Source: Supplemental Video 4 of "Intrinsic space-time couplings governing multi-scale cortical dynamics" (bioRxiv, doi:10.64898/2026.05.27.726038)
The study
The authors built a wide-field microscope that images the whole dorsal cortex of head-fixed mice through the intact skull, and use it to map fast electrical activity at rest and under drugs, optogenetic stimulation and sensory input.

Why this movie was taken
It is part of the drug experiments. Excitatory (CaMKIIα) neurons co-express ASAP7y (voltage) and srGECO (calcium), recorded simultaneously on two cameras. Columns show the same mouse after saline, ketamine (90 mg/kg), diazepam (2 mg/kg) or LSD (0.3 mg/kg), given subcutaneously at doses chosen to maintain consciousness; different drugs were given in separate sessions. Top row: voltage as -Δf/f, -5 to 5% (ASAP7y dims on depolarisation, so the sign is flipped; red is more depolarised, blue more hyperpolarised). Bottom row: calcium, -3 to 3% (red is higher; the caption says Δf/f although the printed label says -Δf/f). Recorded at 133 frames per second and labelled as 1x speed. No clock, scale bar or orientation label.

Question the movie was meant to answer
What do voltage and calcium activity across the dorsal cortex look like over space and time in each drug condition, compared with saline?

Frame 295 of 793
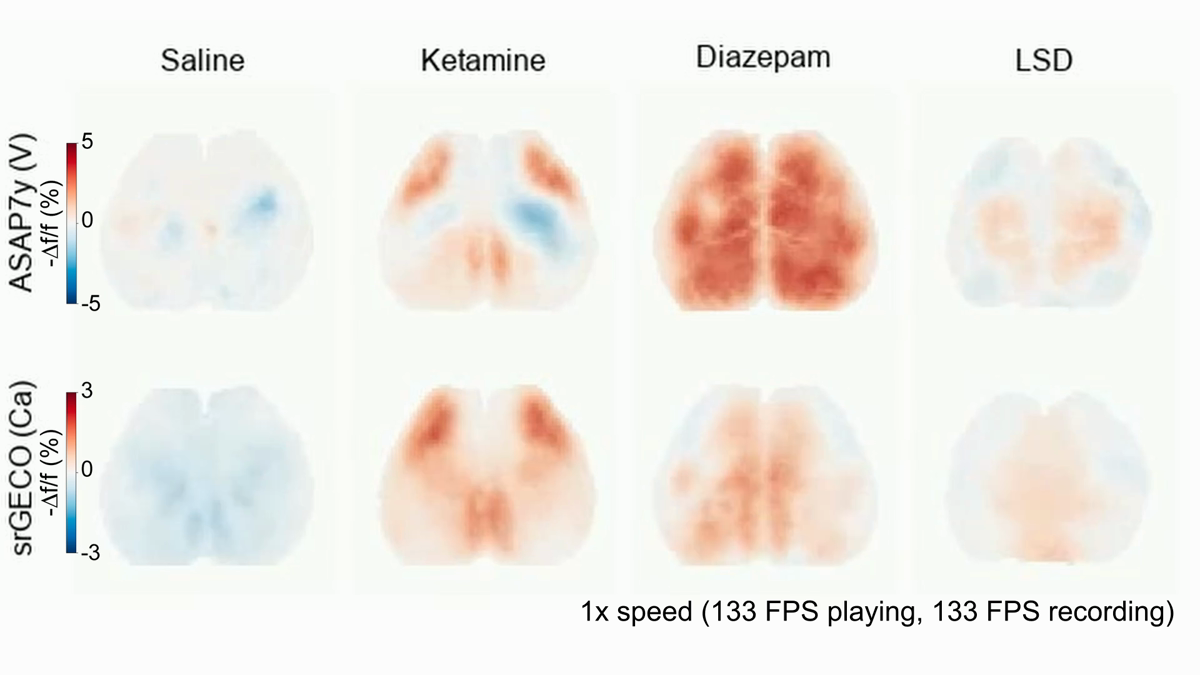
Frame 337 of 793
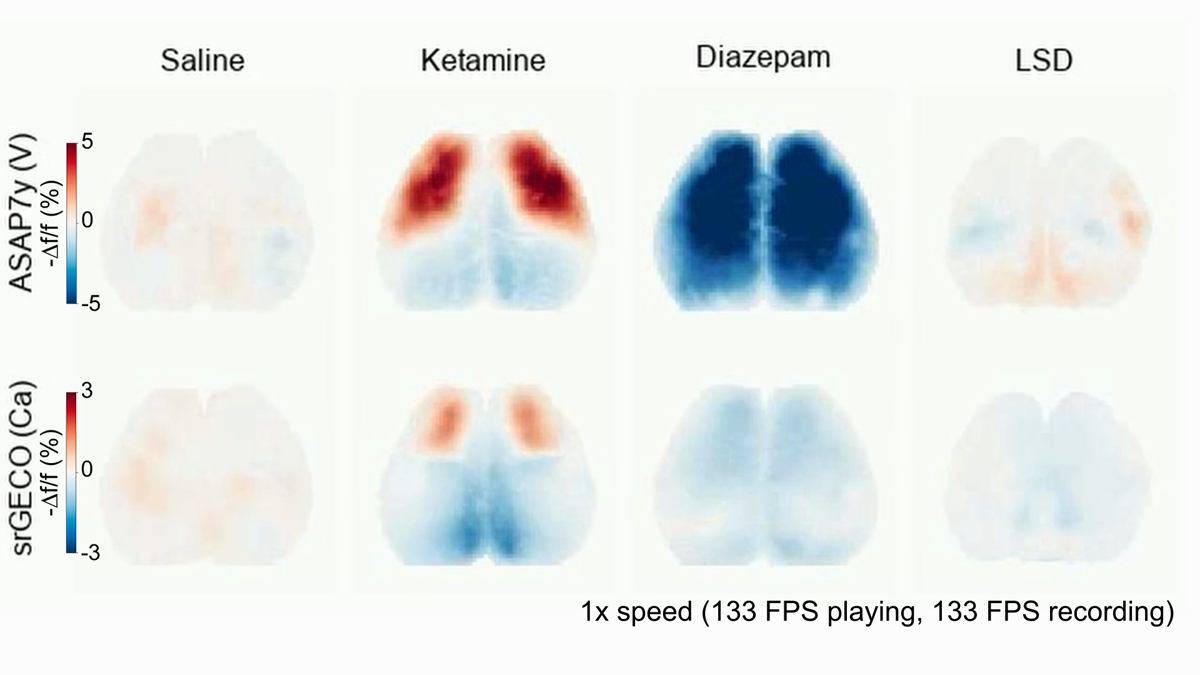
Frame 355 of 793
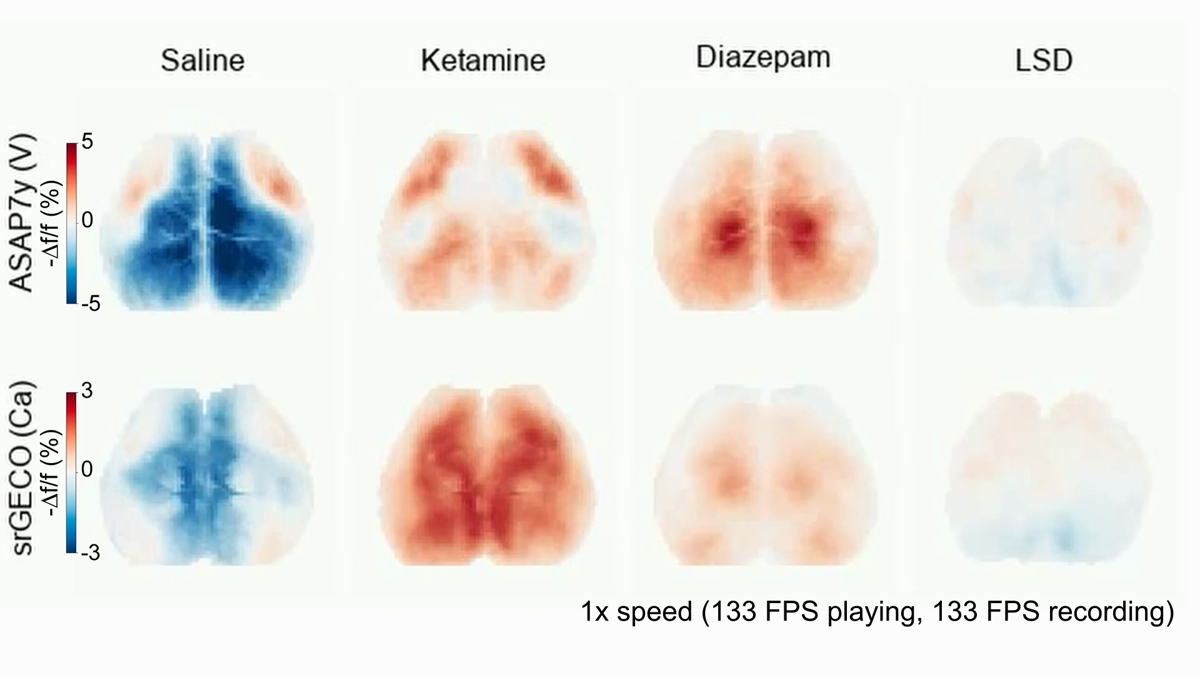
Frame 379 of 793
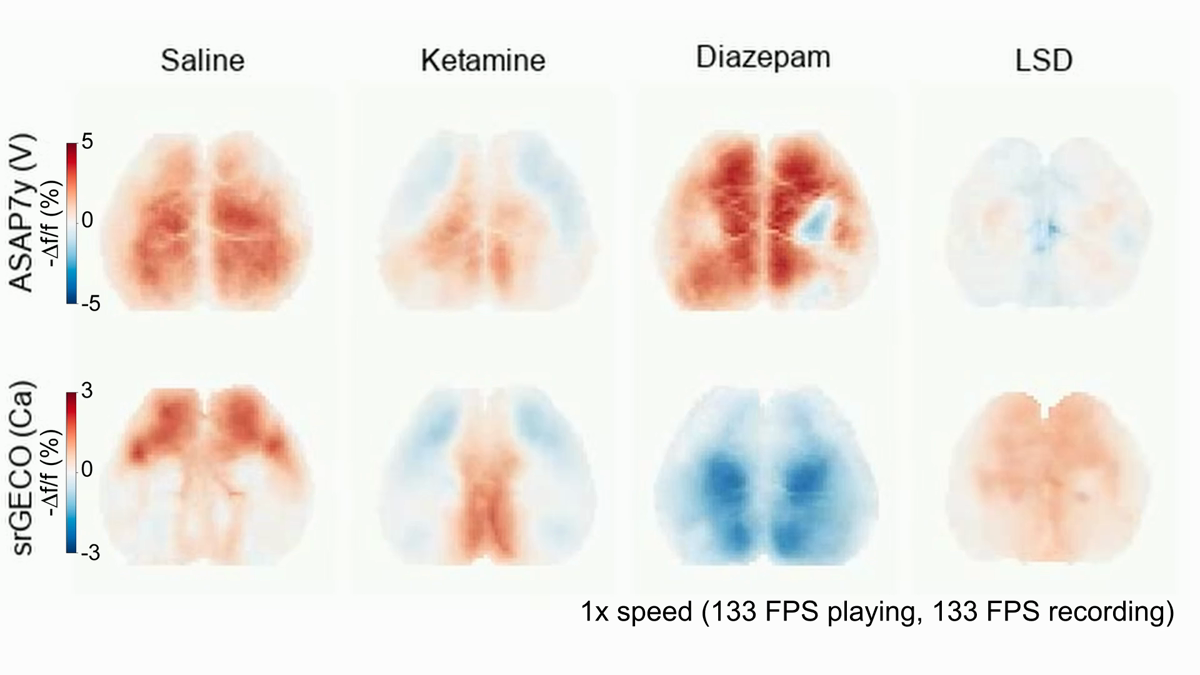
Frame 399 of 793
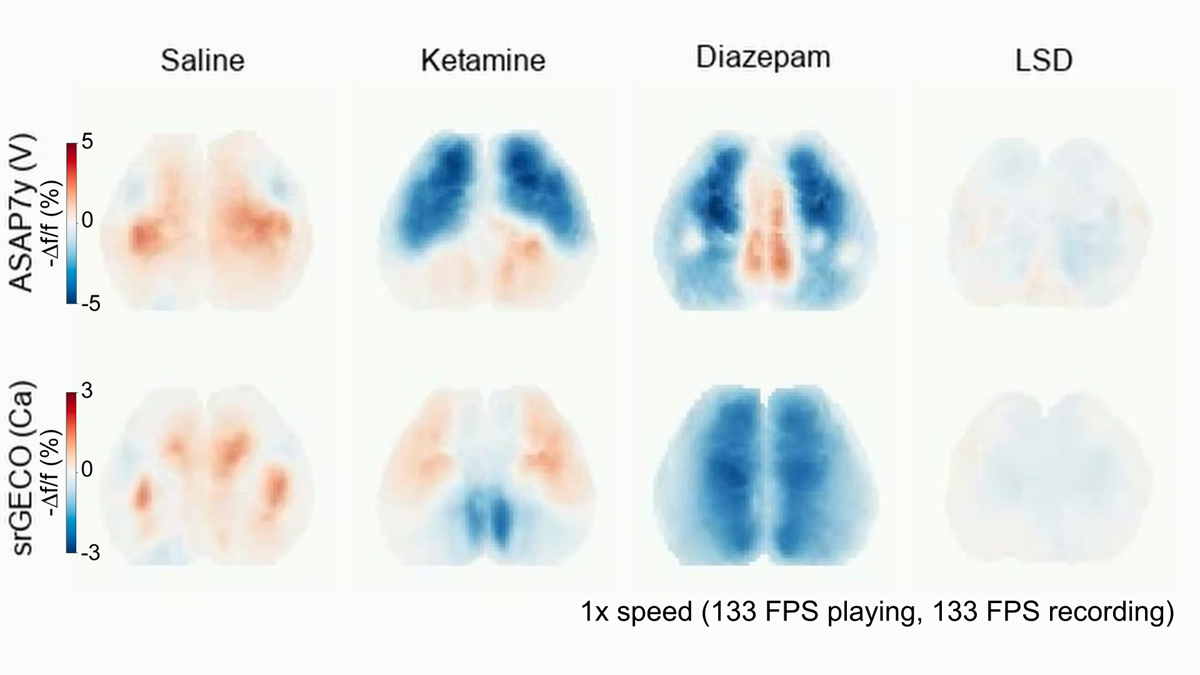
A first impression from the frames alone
After a down state, calcium surges far more in visual cortex than the nearly even voltage rebound predicts. Seen: at 299 and 566 visual calcium is at or near the top of the scale, while voltage there is only weakly (299) or moderately and evenly (566) depolarised. The earlier up state at 278 has calcium highest in central and medial cortex instead. The notes report visual overshoot and suggest rebound spiking, but not the area-dependent mismatch in gain. Established: calcium lags voltage and depends on spiking. Inference: visual neurons may fire synchronous rebound bursts, or the calcium may come from layers or dendrites that contribute little to pooled ASAP7y.

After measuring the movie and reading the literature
Occasional oversized visual calcium rises under diazepam
In one diazepam-treated mouse, visual cortex calcium rose to about twice the level predicted from voltage after 5 of 31 local voltage dips, while the other 26 showed no such excess, so this is an occasional event of unknown cause and not a regular rebound surge.

Not testable here, and therefore first: laminar spikes, the unclipped 133 Hz data, movement, and the other diazepam mice. Everything below is one mouse and one short clip.

After diazepam the cortex alternates between hyperpolarised down states and depolarised up states. The first reader saw calcium surge in visual cortex at frames 299 and 566 over modest, even voltage, and proposed rebound bursts or layer mismatch.

I converted both colour maps to percent. Calcium trails voltage by about one kept step, and at 299 visual voltage had just been 2.5-2.7%, so part of that mismatch is lag. A lagged linear kernel fitted to visual cortex explains 80% of its calcium variance, yet predicts 1.2-1.4% where calcium reaches 2.6-2.9%. The excess is bilateral and centred on V1, with a weaker retrosplenial part. So the named frames do hold a real excess.

The generalisation fails. Five of 31 local transitions show it; 26 do not, including one of the deepest down states. Four of 30 remain in unclipped pixels. After 23 global down states the mean V1 residual is zero. Other areas have 0-2 such events each.

The cause is open. In the five events calcium peaks are 2.0-2.3 times predicted and the preceding calcium troughs 1.2-1.4 times. Excess in both phases, with deeper and steeper voltage swings, suggests stronger coupling when neurons fall silent and fire together. But the excess is mostly on the rise, coupling is not raised before the down state, and the trough-peak correlation weakens without the five events (rho 0.58 to 0.30) and occurs in four other areas. These results keep rebound firing alive at about 25%. Brief voltage peaks lost between kept frames are also possible.

Unequal gain by itself is ordinary: retrosplenial cortex has the highest gain under ketamine as well as diazepam, and under ketamine it is motor and barrel cortex, not V1, that show skewed calcium.

The paper already flags unique voltage-to-calcium dynamics in V1, divergence during flashes, and a motion-linked rise of posterior calcium against falling voltage. Its diazepam event panels show voltage only. A voltage-to-calcium power law is known in macaque V1. What is left as new is five large V1 calcium peaks. The deciding test is to fit the full-rate, unclipped data from all three mice with motion energy as a covariate, and to record V1 spikes by layer across these transitions.

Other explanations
Rebound firing after a down state, about 25%. For: the excess is mainly on the rise (2.0-2.3 times against 1.2-1.4 in the trough) and no gain change precedes the down state; residual tracks trough depth (rho -0.36, p 0.047); a trough-history term lifts V1 R2 from 0.799 to 0.821. Against: 26 of 31 show no such excess, event 273 included; down duration is unrelated (rho -0.04); the trough is too deep as well.

Undersampling and clipping, about 20%. Brief V1 voltage peaks may be skipped and V troughs are clipped (45% of V1 pixels at 557, 14% at 289). Against clipping: four events survive in unclipped pixels. Skipped peaks cannot be tested from this file.

Movement or arousal, about 10%. Extended Data Fig. 5d,e: during high motion 0.5-9 Hz calcium rises in visual, medial associative and medial somatomotor elements while voltage falls, a similar posterior split, and the diazepam session has many motion bursts. No motion trace accompanies this movie, so untested.

Layer or indicator mismatch: the histology shows unlike depth profiles by eye; it could produce any of the above and cannot be separated.

Bleed-through or blood, about 5% together: bleed-through error would be instantaneous and proportional to voltage, which the kernel absorbs; blood is too slow for a roughly 0.3 s excess (inference).

Static nonlinearity alone: voltage squared gives R2 0.803 against 0.799. Not sufficient.

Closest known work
Nearest: the source preprint (opened), which already reports distinct V1 V-to-Ca filters and motion-dependent posterior divergence; it does not examine diazepam down-up cycles.
PMC11838743 (opened, passages): macaque V1, widefield GEVI and GCaMP6f linked by a static power law and temporal blur; same kind of V1 nonlinearity, but visually evoked and drug-free.
PMC8363939 (opened, passages): diazepam in mice lowers slow-wave amplitude, OFF-period incidence and local synchrony in motor cortex during sleep; opposite direction, no V1 calcium.
PMC11116703 (opened, passages): retrosplenial calcium components dominate in deep isoflurane; similar posterior emphasis, no voltage.
PMC7259746 (abstract only): enhanced bursting in NREM sleep; possible cell mechanism.
PMC12894671 (abstract only): 5-Hz voltage oscillations shared by visual and retrosplenial cortex.
Left as new: five doubled V1 calcium peaks in one mouse under diazepam.

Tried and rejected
My own earlier wording that gain doubles in both the silent and active phases: rejected, the trough is only 1.2-1.4 times predicted. Gain raised before the down state: not found (p 0.8). Same-frame comparison: rejected because of lag. One kernel for all areas: V1 R2 0.79, RSP 0.75, against 0.80 and 0.86 with own kernels. Two-sided kernel: V1 R2 unchanged, skew reduced, five events kept with smaller ratios. Quadratic 0.803, other areas' voltage 0.784 (worse), prior-trough term 0.821. Unclipped pixels: 4 of 30 kept in V1; SS and MO have no unclipped pixels and barrel one, so that control is missing there. Ketamine contrast: V1 is well fitted (R2 0.89, skew 0.36) while MO and barrel have skew 1.37 and 1.39, so the measure finds supralinear calcium elsewhere and V1 is not special in every state. Saline V1 skew 1.81 with R2 0.19 is uninformative.

